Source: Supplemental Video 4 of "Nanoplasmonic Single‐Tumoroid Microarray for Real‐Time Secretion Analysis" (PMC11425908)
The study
The authors built a label-free chip, a gold nanohole sensor under an open-top PDMS microwell array, that measures VEGF-A secretion from single human colorectal cancer tumoroids while bright-field images record their form and movement. Tumoroids came from the HCT116 cell line or from three patients (MS, NW, NS) and were kept in normoxia, hypoxia (1% oxygen), or hypoxia after actinomycin D.

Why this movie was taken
It is the example of a patient MS tumoroid in normoxia, without drug. Single-panel greyscale bright-field, 10× objective, no fluorescent marker, cropped to one microwell unit. The central well holds the tumoroid; the smaller wells left and right are detection wells, joined to it by channels with micropillars that pass protein but are meant to block cells and debris. The pale vertical band over the left detection well is probably the highlighted spectrometer slit. Frames are about 10 min apart; the printed clock runs from 0 to 20.71 h. Scale bar 100 µm.

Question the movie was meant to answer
What happens to the tumoroid's size, shape and position in the well over this period?

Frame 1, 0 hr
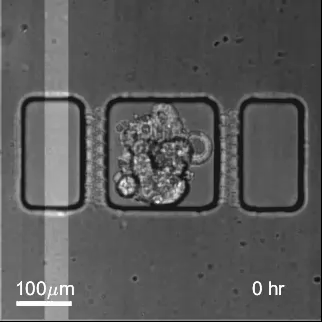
The system is a patient MS colorectal tumoroid, a self-assembled cluster of tumour epithelial cells, alone in a microwell in normoxia without drug. In such clusters, cell-cell junctions and actomyosin tension usually hold the mass together and round it, while division, death and shedding set its size. The cells secrete VEGF-A, the signal tumours use to recruit vessels; it should diffuse through the micropillar channels to the gold nanohole sensor in the flanking wells. Bright-field contrast shows only form, so secretion cannot be read here. The experiment asks whether the tumoroid grows, reshapes or moves while being measured.

At the start the tumoroid is irregular and not yet one compact body. It spans roughly 130 by 180 µm, most of the well's height, leaving little room to travel. Its lower part is a dense, lobed mass with a sharp refractile edge, suggesting thick, tightly packed cells. The upper part is paler and looser, with single rounded cells visible, perhaps loosely attached or damaged during loading. A refractile ball about 40 µm wide sits at one lower corner, probably a small separate cluster. On the opposite flank a smooth-walled ring surrounds a clear interior, possibly a small epithelial cyst with a lumen, though a large swollen bleb is also possible. Both detection wells are free of cells.

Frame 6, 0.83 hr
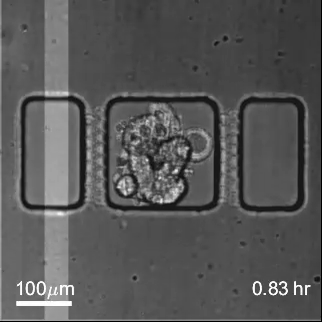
The tumoroid is reorganising, and the smooth-walled vesicle on its flank has already begun to swell. Over 50 minutes the clear interior of this vesicle widens from about 40 to 46 µm and its outer diameter from about 60 to 64 µm, so fluid is probably entering it. Its centre also shifts several micrometres along the flank, which suggests it is only loosely held by the main mass.

The tumoroid's loose upper part gains a smoother, more continuous outline, as if scattered cells are being drawn into one body, and moves only about 3 µm away from the vesicle. Cadherin adhesion and cortical actomyosin tension probably drive this, though settling could also sharpen the edge. Several round profiles, each roughly 15-20 µm across, now stand out inside this part; they could be rounded cells, vacuoles or small lumens, and bright-field cannot separate these.

The dense lower mass is not rounding up yet. Its lobes become more distinct around a dark V-shaped cleft, and the notch on its outer flank deepens, so tension seems to act within each lobe rather than across the whole cluster. The small cluster stays in its corner, and no cells enter the detection wells.

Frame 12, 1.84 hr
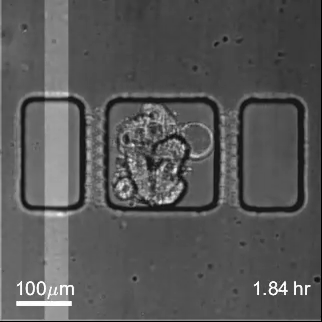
The tumoroid is still remodelling in place, but its parts are becoming more distinct instead of merging. The smooth-walled vesicle on its flank changes most: its clear interior widens from roughly 46 to 59 µm, about a doubling in volume if spherical, while its outer diameter grows only from about 64 to 71 µm. The rim thins from about 9 to 6 µm, so that the volume of wall material, estimated from the two diameters, stays nearly constant. That is what a closed epithelial shell would do if ion transport drew water into the lumen and stretched the surrounding cells flat. A rim of about one cell height fits a swelling membrane bleb less well, although refraction can broaden it.

The looser upper part moves about 8-10 µm away from the vesicle, carrying its round profiles together, which supports the view that these cells are mechanically joined. Below it, the upper dense lobe gains a sharper boundary and the central cleft extends downward, so tension still seems to act lobe by lobe. The small corner cluster develops a dark centre ringed by brighter material, perhaps a lumen, though tilting could produce this too. Overall growth is not evident.

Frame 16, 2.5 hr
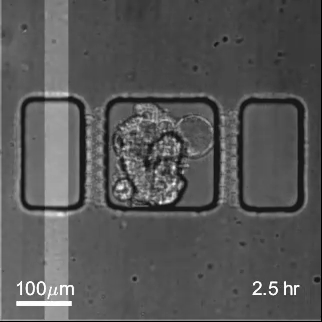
The vesicle on the tumoroid's flank is now clearly swelling. In 40 minutes its clear interior widens from about 59 to 72 µm and its outer diameter from about 71 to 80 µm, so the enclosed volume rises by roughly 80% if it is spherical, while its rim thins to about 4 µm. This is too fast for cell division and favours water entry into a cyst lumen behind ion transport; a large bleb is less likely. A height change alone fits poorly.

The vesicle's far side has reached the well wall, so it now expands back toward the tumoroid and along the wall toward the top of the well, by about 10 µm in each direction. The upper mass shifts about 10 µm the other way while the base stays put, so the vesicle may be pushing it, though the cells' own contraction could contribute.

The upper dense lobe narrows and the central cleft becomes less open, as if the lobes are being drawn or pressed together. The corner cluster loses its dark centre, which weakens the earlier suggestion of a lumen there. No cells enter the detection wells.

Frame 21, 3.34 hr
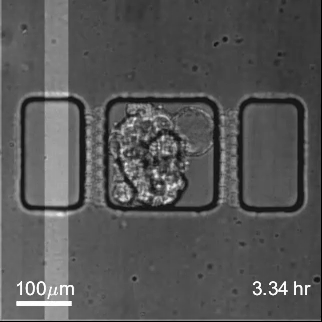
The tumoroid's flank vesicle keeps taking on water, growing from about 75 to 85-90 µm across in 50 minutes, roughly half again in volume if spherical. With the well wall blocking it on one side, it now extends mainly along that wall toward the top of the well. At this size, a multicellular cyst filling behind ion transport seems likelier than a single-cell bleb, though no cell borders are resolved in its thin rim.

The main mass is also becoming more compartmented. Round profiles roughly 20-35 µm across sharpen in the upper part, including one beside the vesicle that appears to enlarge, and a dark-centred one emerges in the lower lobe. These could be small lumens opening by the same fluid transport, but rounded cells or a focus change could look alike. The central cleft breaks up as textured material fills it, perhaps as the lobes press together. The uppermost cells shift another 10-15 µm away from the vesicle while the base stays anchored. The corner cluster stays separate.

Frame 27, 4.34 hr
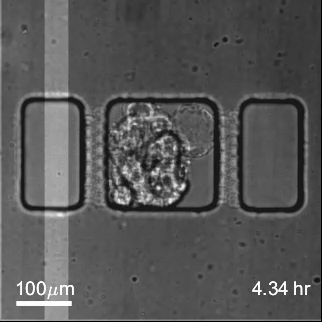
The tumoroid's large flank vesicle is slowing its expansion as it runs out of room. It gains only about 5-10 µm, reaching roughly 95-100 µm along the well wall and nearly touching the top wall. Its thin rim becomes uneven and partly double-contoured, which could mean folds, cells within the wall, or lost tension. A fluid-filled cyst pressed between walls and tissue remains plausible.

A second smooth dome rises from the uppermost cells, widening steadily from about 35 to 43 µm with a clear interior. Fluid entry could again drive this, into either a lumen or a bleb. The round profile beside the vesicle, however, shrinks and blurs, so the earlier hint that it was an enlarging lumen is not sustained.

The looser upper tissue spreads to the opposite side wall, perhaps pushed by the vesicle; it has shifted nearly 30 µm since the start. The corner cluster also moves, by several micrometres deeper into its corner, as if the whole outer flank were being pressed toward the wall. The dense lobes develop several dark, rounded compartments 15-20 µm across, and their outer notch becomes shallower, suggesting they are drawing together there. The base hardly moves.

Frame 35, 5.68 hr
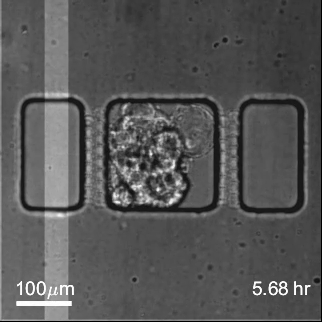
The tumoroid's large vesicle has stopped expanding, while a second fluid-filled structure keeps growing. The vesicle holds at about 95 µm, wedged between the well walls and the tissue, so confinement, leakage or weaker fluid transport may now balance water entry. Curved contours and a bright patch gradually appear across its once-clear interior. These could be folds in a slackening wall, material inside it, or parts of the wall coming into focus.

The clear dome on the uppermost cells widens from about 45 to nearly 60 µm and flattens against the top wall. Continued fluid entry fits, though compression also broadens it.

Within the dense tissue, the V-shaped cleft gives way to a band of dark compartments roughly 10-15 µm wide, suggesting that cells rearrange across it; small lumens remain only one possibility. The upper lobe rounds up and the outer notch deepens again, so the earlier apparent drawing together there was not lasting. The base and corner cluster stay put.

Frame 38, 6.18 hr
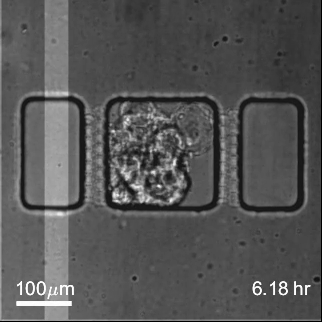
The tumoroid's large vesicle holds steady while its second clear dome keeps filling, more slowly, and its cells keep rearranging in place. The large vesicle stays at about 95 µm against the walls. A ring roughly 8-10 µm across becomes clearer near its upper inner side and more fine texture crosses its interior, which could be a shed cell, a bleb or part of the wall coming into view. It has not visibly collapsed, so a large leak is unlikely.

The dome on the uppermost cells widens by another 3-4 µm, to about 59 µm, so fluid entry there has slowed rather than stopped. Textured tissue beneath it advances a few micrometres and shrinks its clear zone, perhaps because those cells press upward.

In the dense tissue, the dark compartments blur into one another while a curved bright border forms around a unit beside them. This favours shifting cell boundaries over stable lumens, although a change in height may contribute. The lower lobe's dark-centred compartment persists, and the diagonal cleft beside the corner cluster sharpens, so that cluster has not fused. Overall size and position hold.

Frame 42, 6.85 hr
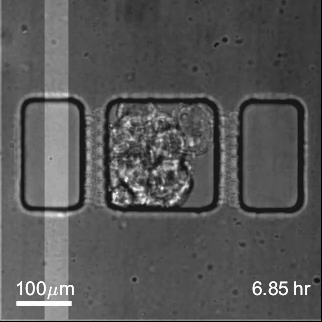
The tumoroid's dense tissue is sorting into rounder, better-bounded lobes, without clear travel. The lower lobe becomes a unit roughly 80 µm across: a curved dark boundary closes along its inner side, its upper shoulder squares off, and its outer edge bulges about 5 µm. The lobe above it also rounds up and broadens slightly toward the vesicle. Cortical actomyosin tension acting within each lobe would explain this, and the dark compartments between them fade further, supporting shifting cell boundaries over stable lumens.

The large vesicle narrows by several micrometres on its tissue side, and looping inner contours become clearer, probably because the advancing lobe indents or folds its thin wall; modest fluid loss is also possible. Its small internal ring widens to about 12-14 µm, which could be a swelling bleb or a change in height. The uppermost dome keeps widening at its slower pace, from about 59 to 63 µm, so fluid still seems to enter it. A round profile about 20 µm across emerges beneath it. The corner cluster remains separate.

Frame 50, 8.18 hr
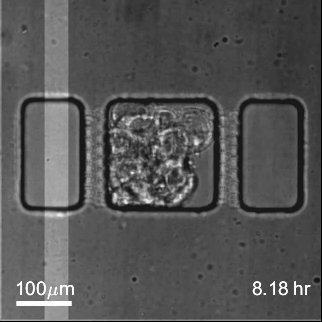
The tumoroid switches from filling to losing fluid in the last ten minutes. Until about 8.0 h its large vesicle holds at 95 µm, and the uppermost dome gradually spreads about 13 µm further into the opposite corner, still swelling. Then the vesicle shortens abruptly to about 85 µm as its upper wall draws down into stacked curved contours, and at the same moment the dome stops advancing and draws back slightly. A shared loss of pressure, from leakage or weaker ion transport, would explain the coincidence; a contraction or tilt of the whole tissue is the main alternative. The empty wells look unchanged across this step, so a shift of focus is a poor explanation. The vesicle's small internal ring moves with the wall and shrinks rather than vanishing.

In the dense tissue, a thin bright boundary grows across the lower lobe's dark centre and then outlines a rounded compartment about 30 µm across, either newly contacting cells or a lumen. That lobe's outer edge bulges another 8-10 µm, while small refractile bodies gather in the notch above it, probably blebs or shed fragments. The cleft beside the corner cluster shortens and narrows but stays dark, so fusion is not shown.

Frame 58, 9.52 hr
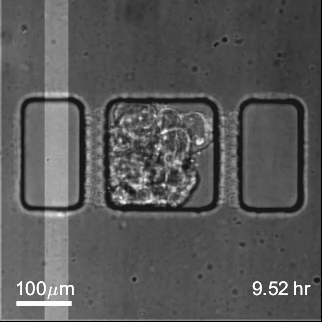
The tumoroid's large flank vesicle is now steadily deflating while the cell mass stays in place. It shortens from about 84 to 70 µm and pulls away from the top wall. Its clear interior narrows, and the contour around it separates from the outer rim on the well-wall side. That pattern fits a cyst wall recoiling and thickening as it loses fluid, probably by leakage or weaker ion transport. The continuing shrinkage makes a sudden tilt or focus shift a poor sole explanation for the earlier drop. The uppermost dome shrinks in step: its far edge draws back about 5 µm, and granular tissue with a smooth convex edge fills part of its clear zone. A refractile body brightens at the vesicle's base, perhaps gathered debris or a dying cell.

The neighbouring dense lobe bulges about 5 µm toward the vesicle, and a line persists through it, probably a cell boundary. Beside it, a round unit sharpens to about 35 µm.

The lower lobe's 30 µm compartment loses its outline, favouring shifting cell contacts over a stable lumen. Rounded profiles 15-20 µm wide appear along the base, and dark gaps still edge the corner cluster, so fusion is not supported.

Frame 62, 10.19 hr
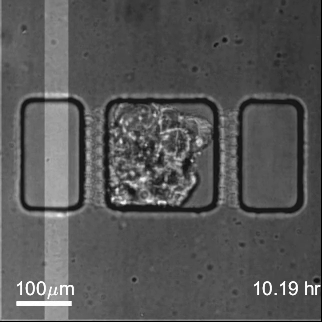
The tumoroid's large flank vesicle keeps deflating, and its wall is now folding. It shortens from about 68 to 60 µm, and stacked, fan-like contours gather on the well-wall side while its clear interior narrows. This fits a stretched cyst wall going slack as fluid leaves faster than the cells can replace it. The wall stays attached at the tumoroid and the well wall, so it crumples rather than pulling away cleanly. The refractile body at its base dims and looks more ring-like, perhaps by moving in height or losing contents.

The neighbouring round unit loses its smooth outline and fills with texture, and the convex edge beneath the uppermost dome becomes granular. Loss of fluid or cell rearrangement could explain both; blebbing, cell damage or focus are also possible. The line through the dense lobe persists, supporting a cell boundary. The base keeps one round profile 15-20 µm wide, and the outer edge hardly moves, so deflation remains local, without travel or clear growth. No cells enter the detection wells.

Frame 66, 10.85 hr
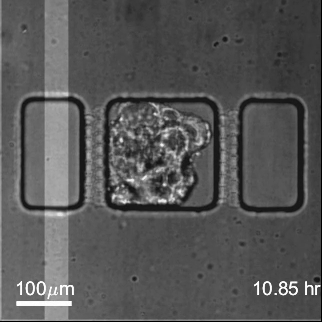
The tumoroid's deflating flank vesicle is letting go of the well wall and recoiling into a compact, thick-walled lobe. Its fan-like folds give way first to a curved band roughly 20 µm thick, then to nested crescents behind a smooth rounded edge, with a thin gap now at the well wall. Elastic recoil and actomyosin contraction could thicken a stretched cyst wall this way once its internal pressure falls. The refractile body at its base gradually merges into the band, so it may have been a fold or wall cell rather than free debris.

The lower lobe becomes separately bounded again: a bright, arched border extends across its top, with dark gaps above, while a rounded compartment about 20 µm wide sharpens inside. Its outer edge, which had been bulging, draws back 4-5 µm. Tension along that border is a likely cause of both. The basal round profile disappears. The line through the neighbouring lobe fades but can still be traced, so a lasting cell boundary remains plausible. A smooth arc also sharpens between the uppermost mass and the vesicle, perhaps a bleb or small lumen.

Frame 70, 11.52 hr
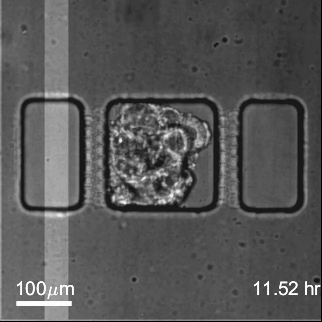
The tumoroid's flank vesicle has largely finished collapsing, and remodelling now centres on the tissue beside it. The recoiled lobe keeps nearly the same outline and its crescent-shaped band persists, so most of the recoverable stretch is probably spent.

The neighbouring dense lobe tightens from roughly 50 to 40 µm across into a nearly complete, bright-rimmed unit. A dark gap widens above it, and a V-shaped cleft gradually reopens on its inner side. Cortical actomyosin contraction, with weaker adhesion to neighbouring cells, would explain this separation; lost support from the vesicle may also contribute. The earlier closing of that cleft was therefore reversible contact, not lasting fusion.

The lower lobe's sharp 20 µm compartment becomes indistinct, again favouring shifting contacts over a stable lumen. Small refractile bodies accumulate in the outer notch, probably blebs or shed fragments, though death cannot be confirmed without a marker. The uppermost mass gains clearer rounded internal borders, while the base and corner cluster stay put.

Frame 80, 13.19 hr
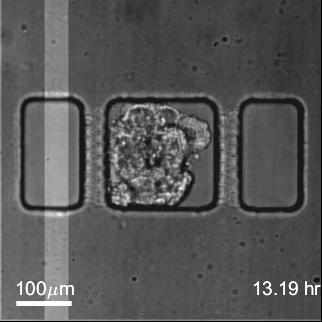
The tumoroid has not kept the separate, bright-rimmed unit that had tightened beside the collapsed vesicle; its tissue is being reorganised into a broader lobe. Within about an hour the 40 µm ring opens and lengthens down the flank, leaving a layered border around textured tissue, then changes more slowly. Neighbouring cells probably regained contact as local tension relaxed, although a rotating or tilting lobe could look similar. The last note's separation was therefore temporary. The central cleft also breaks into smaller dark gaps, again suggesting reversible contact.

The uppermost tissue instead becomes better bounded: two adjoining domes, about 55 and 40 µm wide, gain smooth bright caps. The larger one is still contracting, its far edge drawing in about 10 µm over this interval, so fluid loss probably continues there while surface tension rounds it. Refractile granules gather at the smaller dome's base, perhaps blebs or debris.

The vesicle keeps its size while its thick crescent spreads into finer contours, supporting a relaxed, folded wall that is not refilling. The lower lobe's dark compartment fades late, and the tumoroid neither travels nor clearly grows.

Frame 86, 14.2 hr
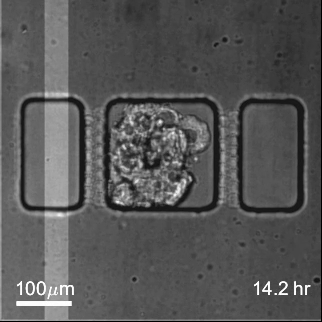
The tumoroid is dividing its tissue into rounded units around a reopening central cleft, with no clear change in size or position. Within the first 20-30 minutes the scattered dark gaps join into a U-shaped gap about 50 µm long, which then persists. This supports reversible contact between the lobes. On the cleft's outer side, loose tissue gathers more gradually into a unit about 45-50 µm across with a beaded bright rim. Cells probably tighten their mutual contacts under cortical tension while pulling away from neighbours, though a height change could sharpen such borders.

The larger uppermost dome steadily loses its smooth cap and contracts to about 40 µm, with a separate 20 µm round profile emerging beside it. Slight fluid loss or cell rearrangement could explain this; the smaller dome persists. A 20 µm compartment sharpens near the outer notch, either a lumen or a rounded cell. The corner cluster rounds up behind a dark gap, arguing against fusion, and the collapsed vesicle does not refill.

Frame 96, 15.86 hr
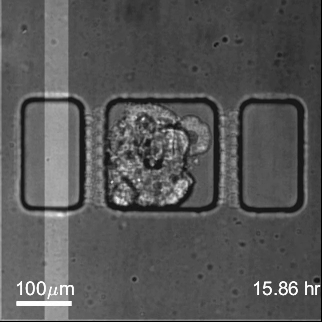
The tumoroid keeps redrawing its internal boundaries, with no clear growth or travel. The interval opens with one of the most abrupt rearrangements of the whole recording: within ten minutes the pattern changes across every lobe, the gap beside the corner cluster lengthens, and the beaded unit across the cleft starts to break up. The empty wells look the same before and after, so the tissue itself probably tilted, settled or contracted as one body. The beaded unit then elongates and dissolves into granular texture within about 50 minutes, so it was a transient grouping.

The smaller uppermost dome holds at first, then flattens and disappears as pale granular tissue spreads over the top into a smooth cap about 100 µm wide. Its fluid may have drained while cells spread together, although tilting could contribute.

Over the last hour the lobe beside the collapsed vesicle tightens again: its upper edge sharpens into a squared, bright border about 55 µm across, and a dark gap opens above it. Cortical actomyosin tension outcompeting adhesion to the tissue above would explain this, as in its earlier, reversible separation. The U-shaped cleft persists, with small refractile bodies inside, perhaps blebs or shed fragments. The gap around the corner cluster remains, further arguing against fusion. The vesicle does not refill.

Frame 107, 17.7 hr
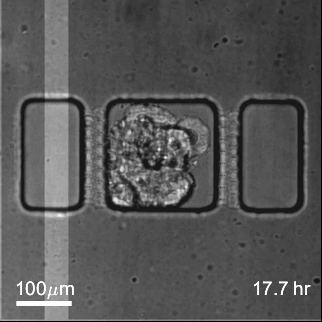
The tumoroid is separating more clearly into lobes, although they still share one footprint. From about 16.7 h, a border forms across the top of the lower lobe and persists, outlining a unit roughly 100 µm wide. The gap beside the corner cluster gradually widens and reaches the base, giving further evidence against fusion. Cortical actomyosin tension pulling each lobe inward, with weaker adhesion between them, would explain both changes, though slight settling could sharpen the borders.

The lobe beside the collapsed vesicle keeps its squared upper edge and first shows upright internal bands, perhaps folds or cell borders. By 17.7 h these are replaced by a bright ring around a dark centre, with a second dark spot below. Either could be a small lumen or a gap between cells, and similar compartments have been short-lived here.

The smooth cap persists above a clearer dark boundary, so it is more than a momentary shape. The cleft stays open, the vesicle does not refill, and overall size and position hold.

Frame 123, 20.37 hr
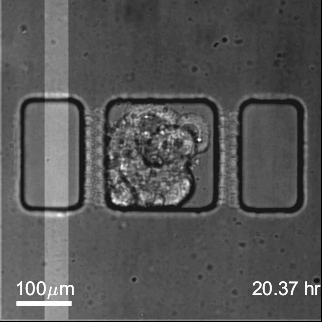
The tumoroid is rounding the lobe beside the collapsed vesicle into a broader unit, still without clear growth or travel. The lobe's ring with a dark centre is gone within half an hour, so it was not a stable lumen. From about 19 h its squared edge gradually curves and bulges 5-10 µm into the vesicle, while tissue fills much of the central cleft, leaving a narrower arc with a rounded body at its base. Cells regaining contact across the cleft under shared cortical tension would explain this, although tilting could contribute.

The pressed vesicle narrows on that side, and a bright refractile speck appears in it by 19.9 h, perhaps a shed fragment or dying cell; it does not refill.

The lower lobe's upper border blurs and its outer shoulder smooths, so the separation described last time is partly reversed. The gap beside the corner cluster also thins late near the base, but still bounds it. The top cap becomes more granular, perhaps through blebbing. The detection wells stay free of cells.

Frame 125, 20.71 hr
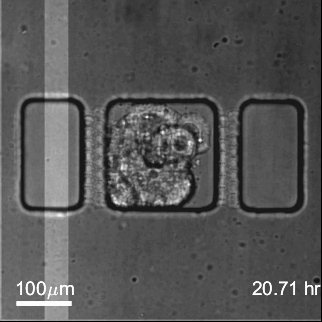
The tumoroid ends the recording still remodelling its lobes. In the last 20 minutes the lobe beside the collapsed vesicle rounds further, and a bright ring about 35-40 µm across closes around a dark centre that widens from roughly 15 to 20-25 µm. Cells tightening around a small lumen or gap could produce this, as could a change in height. The similar ring at 17.7 h lasted about half an hour, so this one cannot be called stable.

The rounded body at the base of the cleft blends into the tissue while the dark arc below it persists, consistent with cells regaining contact there. The gap beside the corner cluster softens but remains, so fusion is still unproven. The vesicle and its refractile speck hardly change.

Over 20.7 h, fluid-driven swelling and collapse, along with reversible lobe contacts, dominated the changes. The tumoroid did not cross the well, but its looser tissue shifted nearly 30 µm to one side wall in the first hours, and the mass apart from the vesicle ends covering about 14% more floor than at the start. Spreading or flattening could cause that as well as growth, since a flat view cannot measure volume. No cells reached the detection wells.

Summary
This patient tumoroid behaves as several cohesive but loosely coupled lobes plus thin-walled, fluid-filled structures. Ion-driven water entry probably inflates the latter, while adhesion and actomyosin tension probably reshape the lobes. From the first minutes to 4.3 h the flank vesicle swelled from about 60 to 95-100 µm in its longest dimension until the well walls confined it. In its first 2.8 h its rim thinned from about 10 to 4 µm at nearly constant wall volume, as a stretched epithelial shell would. Meanwhile the looser tissue shifted nearly 30 µm to the opposite wall and the corner cluster moved about 20 µm into its corner. A second clear dome on the upper tissue widened to about 60 µm by 6.2 h and kept spreading until 8.0 h. Between 8.0 and 8.2 h both reversed together: the vesicle dropped to about 85 µm and the dome began to draw back. The vesicle shrank to about 60 µm by 10.2 h, then detached from the wall and recoiled into a thick crescent by 10.9 h without refilling. From 11 to 20.7 h the lobes repeatedly tightened, separated and regained contact, with an abrupt whole-tissue rearrangement near 14.3 h, while ring-like compartments came and went. VEGF-A secretion, the signal the chip measures, is not visible here.

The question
The movie answers this partly. Shape is answered clearly: the tumoroid remodels continuously, with the vesicle inflated at 4.34 h, deflating at 9.52 h and collapsed at 13.19 h, and the lobes rearranged at 20.71 h. Position is also fairly clear: the tumoroid never leaves the central well or crosses it, but its looser tissue moves to one side wall between 0 and 4.34 h, and the lower lobe's outer edge advances about 20 µm by 9.9 h, then draws back about half of that. Size is unresolved. Excluding the vesicle, the projected area rises by about 14%, nearly all by 9.5 h, and then stays roughly level. Flattening, loose cells settling or growth could cause this, and a flat view cannot give volume.

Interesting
1. The vesicle's swelling, abrupt shrinkage and recoil suggest a cyst that loses its seal, and the dome's simultaneous reversal suggests a shared cause, such as a drop in ion transport or a contraction of the whole tissue. I am confident of the size changes and moderately confident of fluid loss; a giant bleb is now unlikely, because the rim is about one cell thick. In intestinal organoids CFTR drives fluid into the lumen (PMC10937908), but unattached colorectal cancer spheroids often carry their apical side outward (PMC6519031), so the direction of transport here is open. Membrane, apical and junction dyes in 3D, a fluorescent dextran and CFTR or Na/K-ATPase inhibitors would test this. If VEGF-A collects inside, collapse could release a pulse, which is speculative; the sensor trace near 8-11 h could be checked.

2. The swelling may belong to this patient's cells. In the companion movies, one MS tumoroid in hypoxia also expanded by about a third until 7.2 h, with clear domes, and then compacted, whereas one given actinomycin D as well shrank, and a solid NW tumoroid in normoxia formed no thin-walled vesicle. An NS tumoroid in normoxia kept one large lumen at steady size. With one tumoroid per condition this is only a hint; handling or a medium change at loading could also start the swelling.

3. The corner cluster stayed bounded beside the main mass for 20 h, while other lobes repeatedly regained contact. It may have low or mismatched adhesion, or a basement-membrane coat. I am moderately sure it did not fuse. E-cadherin and laminin staining would help.

4. A dark-centred ring appears in the same lobe at 17.7 and 20.71 h. It could mark repeated, failed lumen opening, but I have low confidence because gaps or tilting could mimic it. Live F-actin and apical markers in z-stacks would distinguish these.

